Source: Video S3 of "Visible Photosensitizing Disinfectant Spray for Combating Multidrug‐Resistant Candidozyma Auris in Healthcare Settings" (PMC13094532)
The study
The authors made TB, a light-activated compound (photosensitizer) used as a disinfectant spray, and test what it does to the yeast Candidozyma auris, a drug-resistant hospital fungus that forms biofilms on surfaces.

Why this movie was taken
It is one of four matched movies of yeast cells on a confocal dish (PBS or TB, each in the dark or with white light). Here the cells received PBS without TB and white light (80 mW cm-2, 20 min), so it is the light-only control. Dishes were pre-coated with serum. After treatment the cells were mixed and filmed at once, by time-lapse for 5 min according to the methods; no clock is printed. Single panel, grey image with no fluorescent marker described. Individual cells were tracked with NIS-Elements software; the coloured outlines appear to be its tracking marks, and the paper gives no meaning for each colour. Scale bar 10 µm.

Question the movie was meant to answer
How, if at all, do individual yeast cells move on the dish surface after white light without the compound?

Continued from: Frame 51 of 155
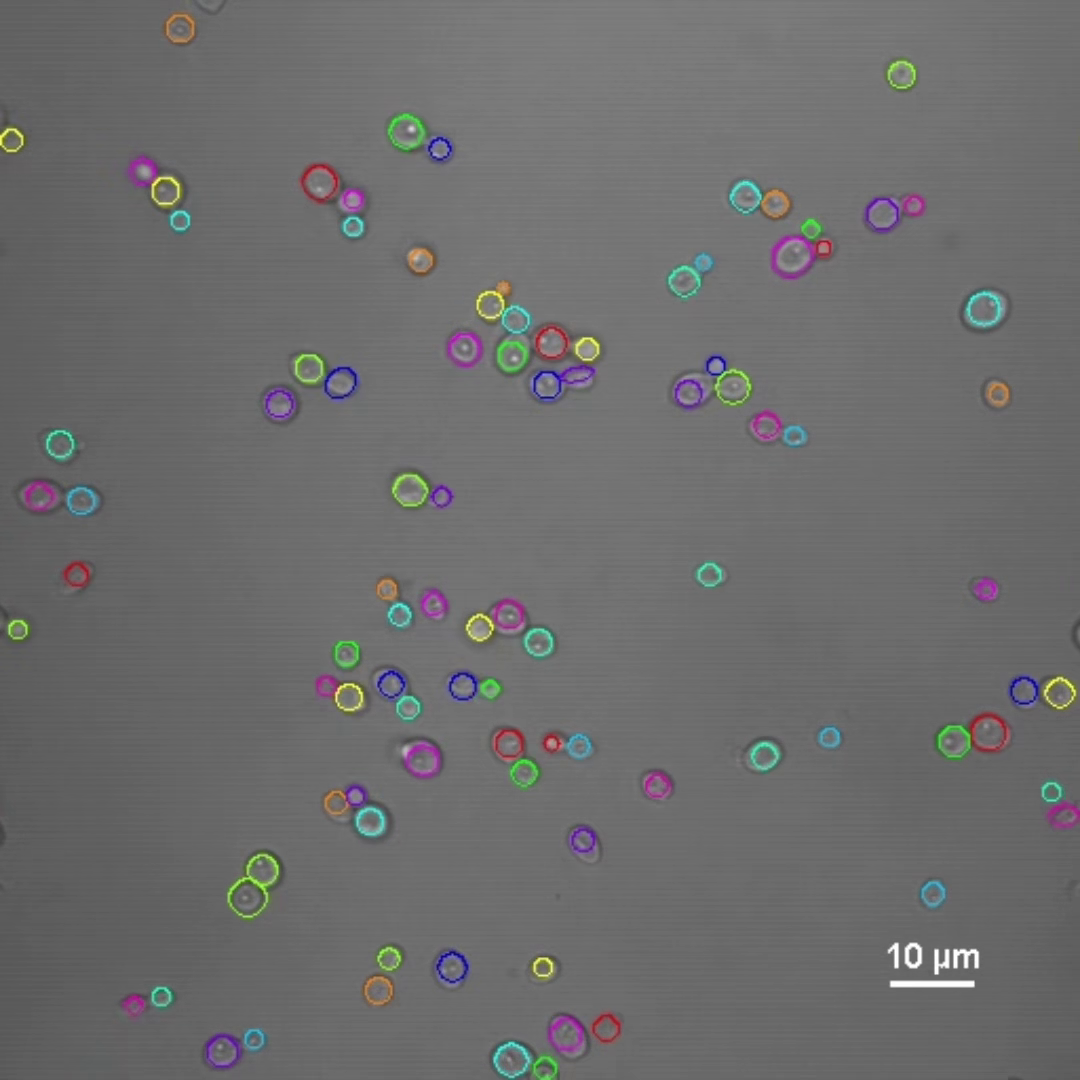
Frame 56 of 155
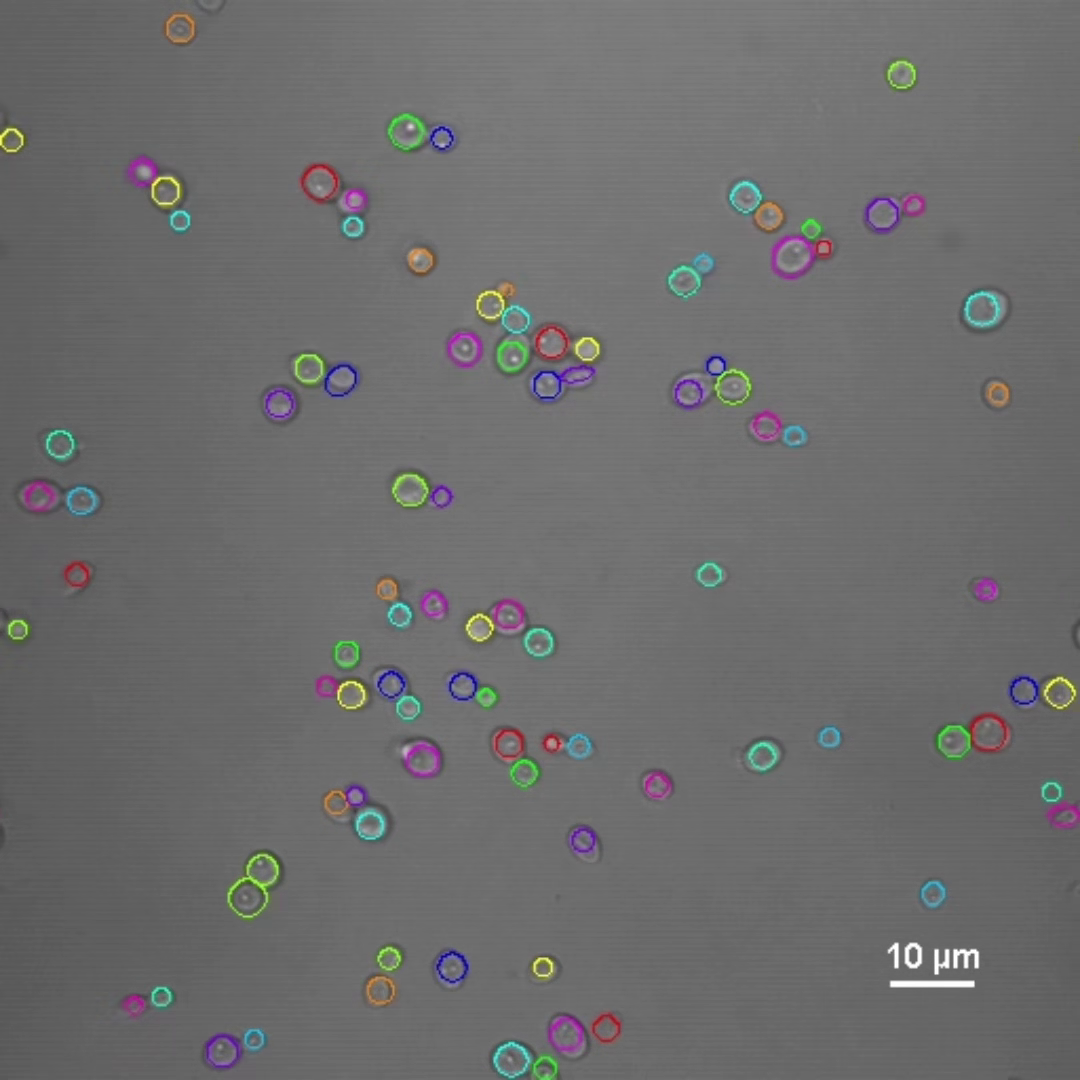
Three yeasts turn about their partners without leaving them, adding to the evidence that a local contact, not the whole wall, holds these mobile cells. The small partner of the large top cell swings about 1.3 µm, the smaller cell of the upper-right pair about 1.7 µm (nearly 30°), and the small partner of the mid-sized cell below centre about 1.2 µm. Each keeps nearly the same distance from a larger cell whose centre stays in place.

The top cell turns opposite to the other two, so bulk flow is unlikely. The partner below centre dips again after its last upward swing, as expected for thermal rocking about a bud neck or adhesin contact.

All three moves appear in one step after an unchanged stretch. Such steps recur about every 4.3 frames, which gives roughly 36 recorded time points, or about 8 s intervals over five minutes, and Brownian pivoting can produce these swings in that time.

Other cells shift by half a micrometre or less, and none detaches, so adhesion still appears intact after light alone.

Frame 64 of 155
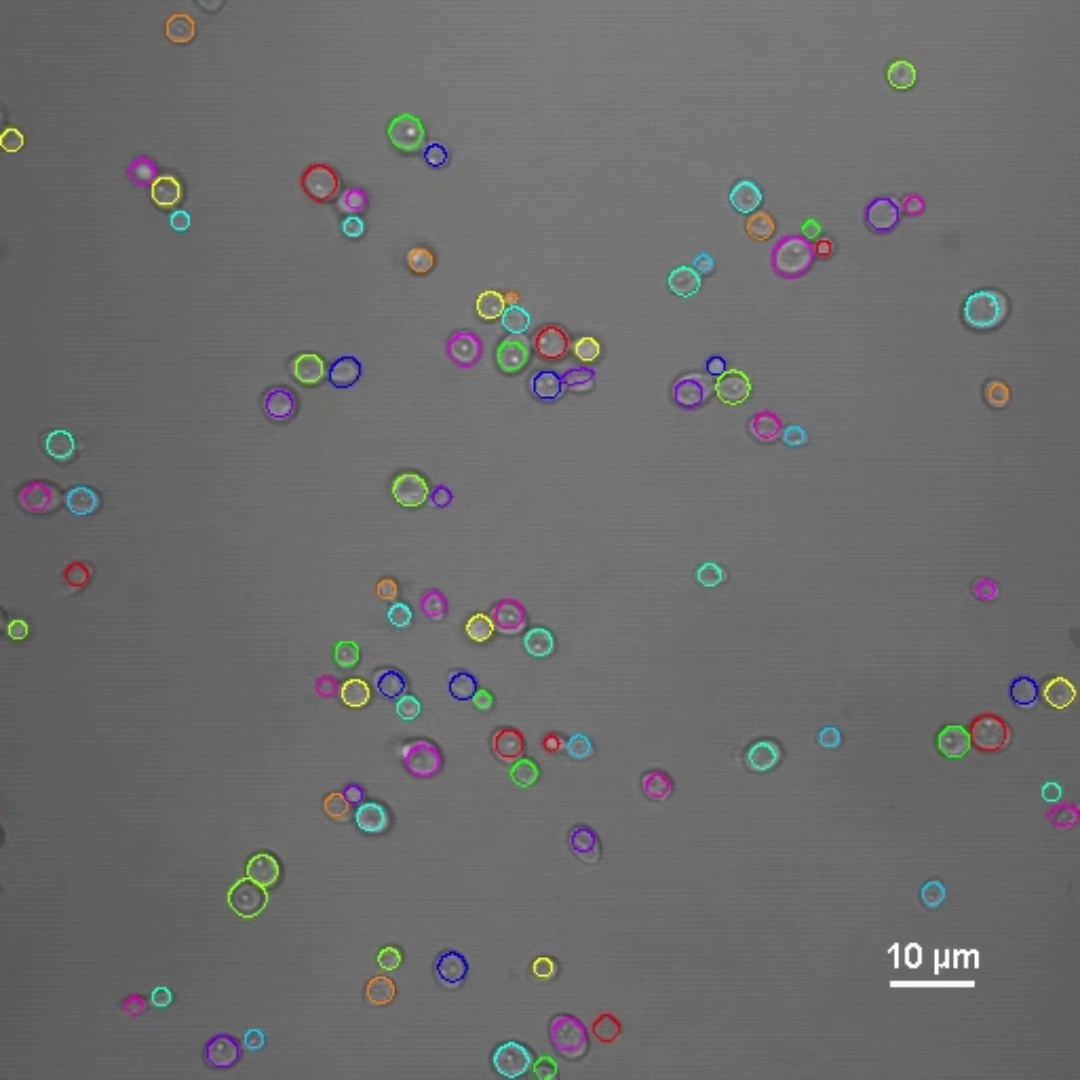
The same linked yeasts keep turning in place. The small partner of the large top cell swings about 2.2 µm (some 30°) in two same-direction steps, and the smaller cell of the upper-right pair swings about 1.9 µm (30°) in the last step. The smallest cell of the central cluster moves about 1.2 µm around its neighbour, while a left-central oval cell turns about 1 µm the opposite way in the image. Each keeps nearly constant spacing, and the mixed directions still favour thermal rocking over flow.

A bright granule in the large top cell shifts in the same rotational sense as its partner, in both steps. If it marks the cell body, the pair rotates as one rigid mother–bud unit on a small surface contact, rather than the partner hinging on a stationary cell as I described earlier. The granule could instead be drifting inside the cell, but that would not normally keep step with the partner.

Isolated cells stay put and nothing detaches, so light alone still shows no visible loss of attachment.

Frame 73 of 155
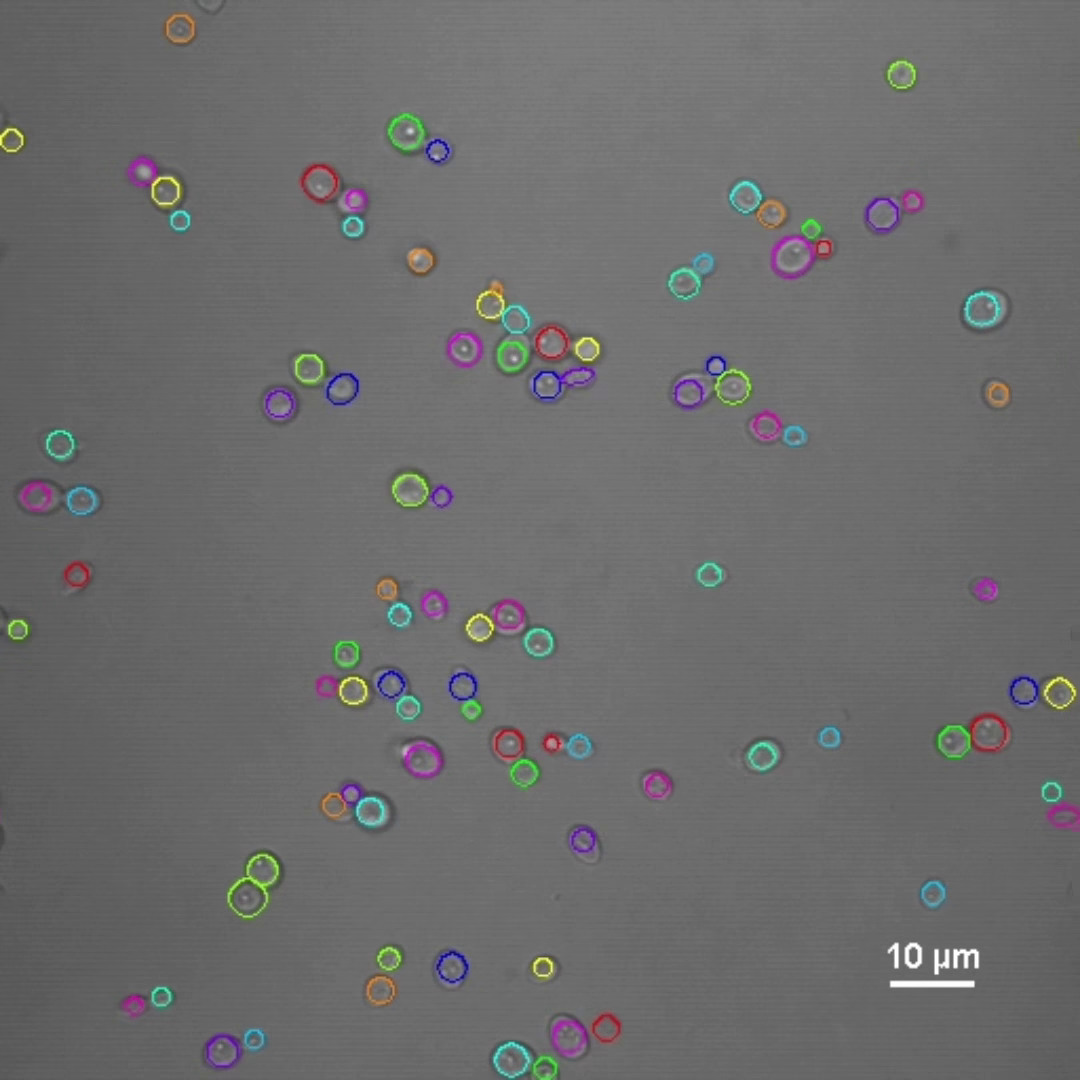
Four linked yeasts keep pivoting, and one now shows which of its contacts is the real bond. The smallest cell of the central cluster swings about 2 µm (roughly 50°) around one mid-sized cell in two same-direction steps, while the gap to a second neighbour nearly doubles. It is therefore probably a bud or adhesin-bonded partner of the first cell and was merely close to the second.

The smaller cell of the upper-right pair turns about 1.9 µm, mainly in one step, as does the small partner of the mid-sized cell below centre, which moves 1.8 µm in the last step. The left-central oval cell turns 1.9 µm over several steps. Two rotate clockwise and two counterclockwise, as expected for thermal pivoting.

The large top cell's partner moves out about 1 µm and comes partly back, and the granule in the large cell turns out and partly back with it. This small swing therefore fits the rigid-pair idea, in which mother and bud rotate together.

Isolated cells stay fixed and nothing detaches, so light alone still leaves attachment apparently intact.

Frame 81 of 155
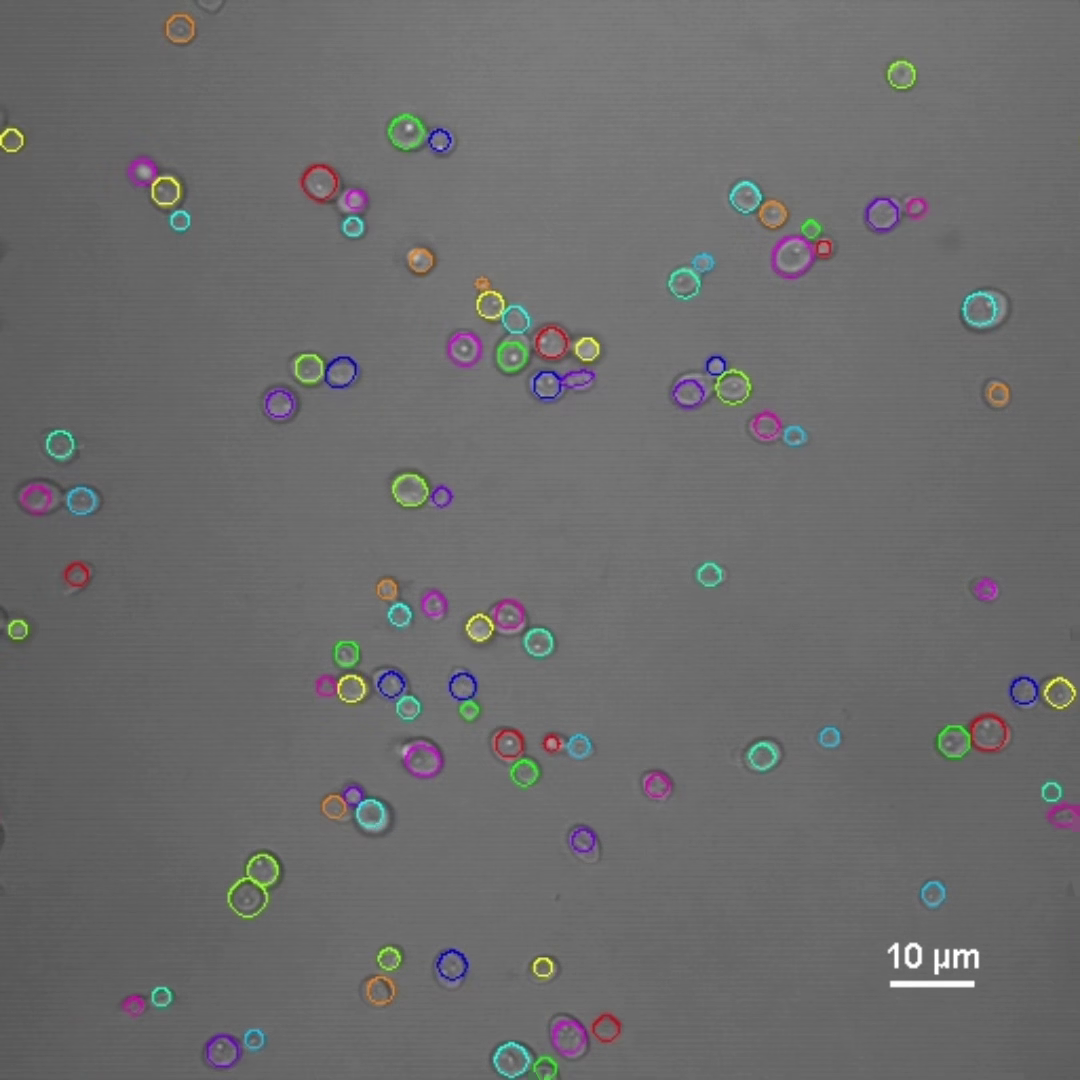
The linked yeasts keep turning, but the left-central oval cell is now less clearly a bonded partner. It moves about 2 µm, mainly in one step, and its centre comes roughly 0.8 µm closer to its neighbour, nearly closing the gap. A rigid bud neck should hold that distance unless the pair tilts, so this weakens my earlier constant-spacing reading. The cell may instead swing on its own loose adhesin contact with the serum coat.

The smallest cell of the central cluster turns about 1.9 µm around its mid-sized neighbour in two same-direction steps, moving farther from the second neighbour and supporting the bond inferred last time. The small partner of the mid-sized cell below centre swings out about 1 µm, then returns slightly past its start, as thermal rocking would produce. The large top cell's partner moves about 1.3 µm.

Isolated cells stay fixed and nothing detaches, so attachment still appears intact after light alone.

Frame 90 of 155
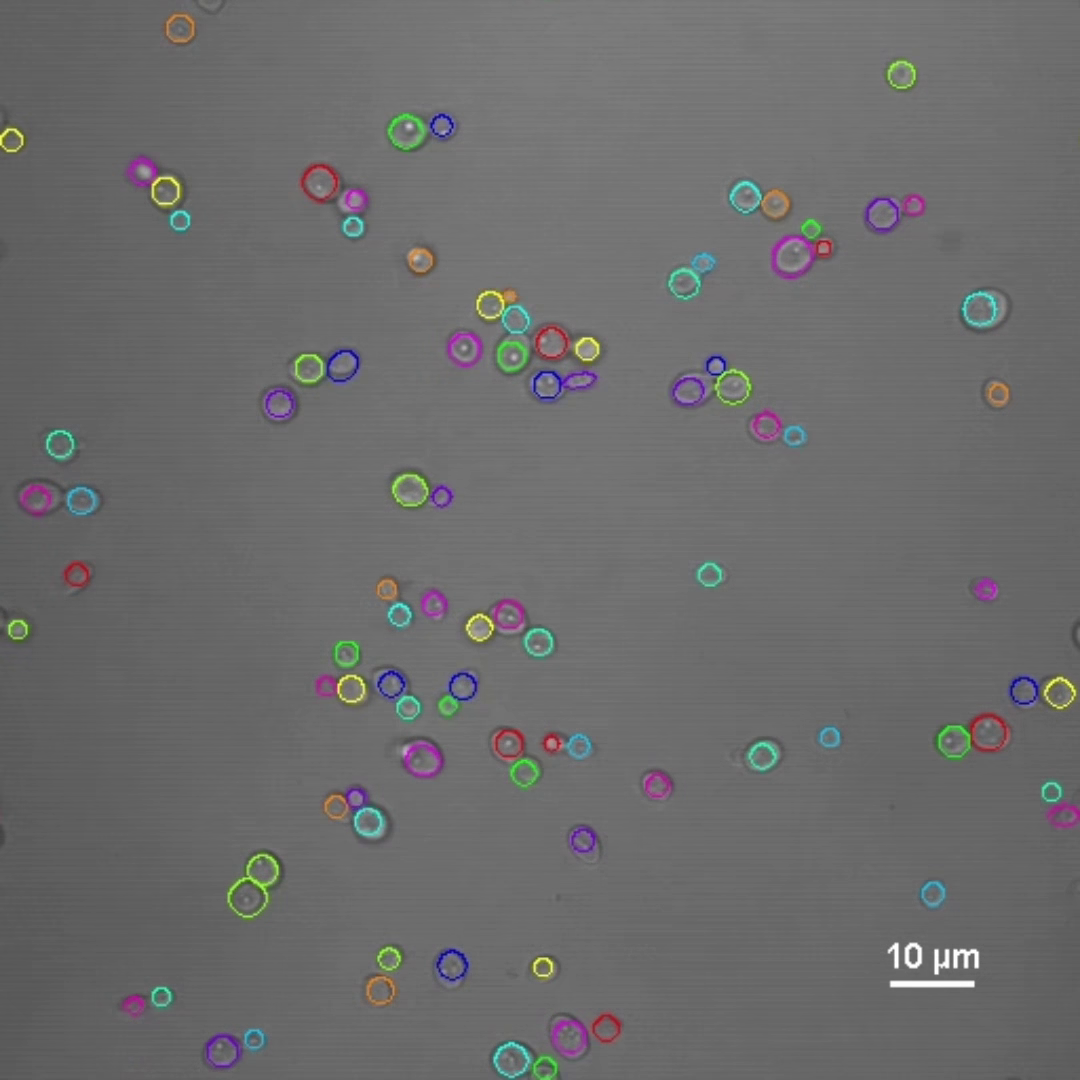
The most mobile yeast reverses course, as expected of a cell driven by thermal jostling on a tether. The smallest cell of the central cluster swings more than 80° around its mid-sized partner, about 3.5 µm in two steps at nearly constant spacing. It comes back beside the second neighbour, undoing much of the outward turn in my last two notes. The partner's centre stays put, but a granule inside it turns about 60° the same way. So the round mother probably spins in place with a rigidly attached bud, rather than the bud swinging on a flexible adhesive contact. The mother's hold on the serum coat must then be small or loose enough to let it spin.

The small partner of the mid-sized cell below centre also turns about 50° (2.5 µm) clockwise in two steps. The large top cell's partner and the smaller cell of the upper-right pair swing 1.8 and 1.2 µm the other way, which again argues against flow.

Isolated cells stay in place and no tracked cell detaches, so light alone still shows no visible loss of attachment.

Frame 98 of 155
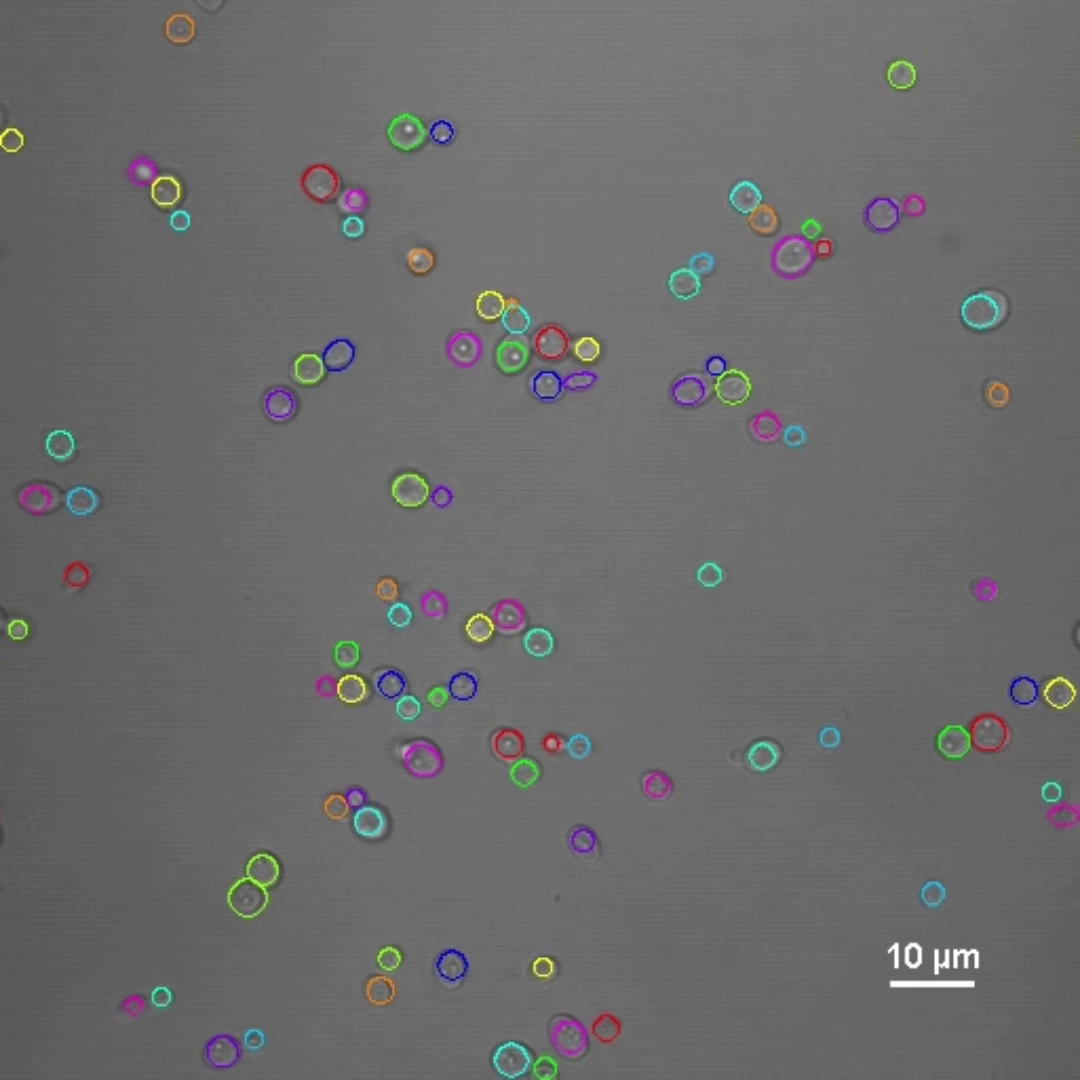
Two linked yeasts now turn back on their last swings, the restoring-free wandering expected of thermal pivoting. The smaller cell of the upper-right pair swings about 2.3 µm (nearly 40°) clockwise around its stationary partner, in two steps, at nearly constant spacing. The large top cell's partner also comes back clockwise, by about 0.8 µm.

The partner of the mid-sized cell below centre instead continues clockwise, about 1.5 µm, while the left-central oval cell turns about 1.4 µm counterclockwise. These cells move in different directions across the dish, so flow still cannot explain them.

The smallest cell of the central cluster creeps another 1.1 µm around its partner until its outline overlaps the second neighbour's. It probably now touches that cell or lies partly above or below it. Such contact could block further turning or let wall adhesins form a second bond; if it swings free again, the contact is only steric.

Isolated cells hold their places and no tracked cell detaches, so attachment still appears intact after light alone.

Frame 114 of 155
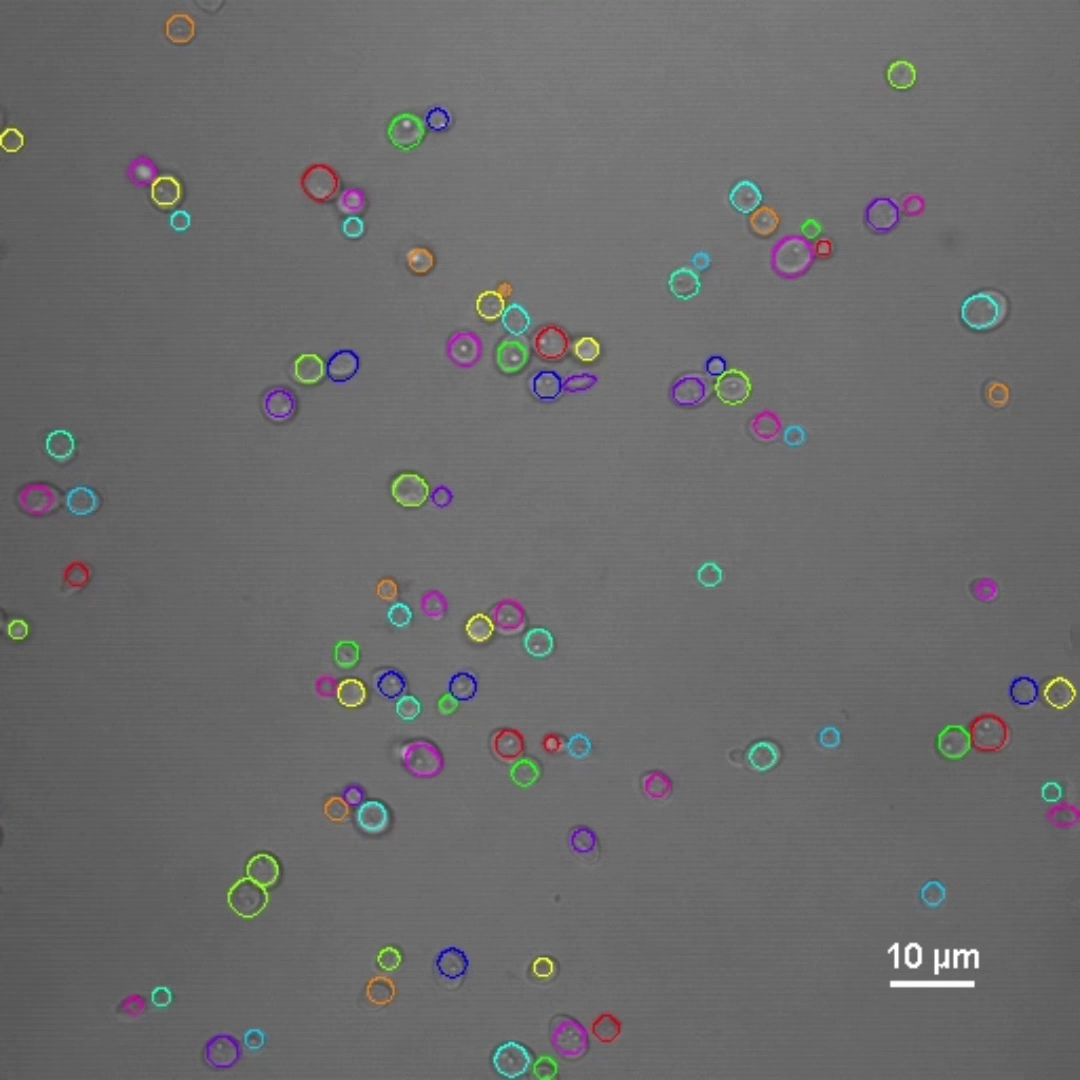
The smallest yeast of the central cluster swings free of its second neighbour, answering the question in my last note: their contact was probably only steric, or too weak to hold. It turns about 2 µm (nearly 50°) around its mid-sized partner in at least two same-direction steps, at nearly constant spacing, while the distance to the second neighbour roughly doubles. So touching alone did not create a lasting wall-to-wall bond here, and the link to the mid-sized cell still looks like the real one.

Two other cells reverse their last swings by about 1.5 µm each: the partner of the mid-sized cell below centre goes counterclockwise and the left-central oval cell clockwise. The large top cell's partner also turns back counterclockwise, about 1.6 µm. Such reversals fit thermal pivoting, and the mixed displacements still argue against flow.

The smaller cell of the upper-right pair swings about 1 µm further clockwise and then returns almost exactly to its start, so its lack of net movement hides continued rocking. Isolated cells hold their places and no tracked cell detaches, so attachment still appears intact after light alone.

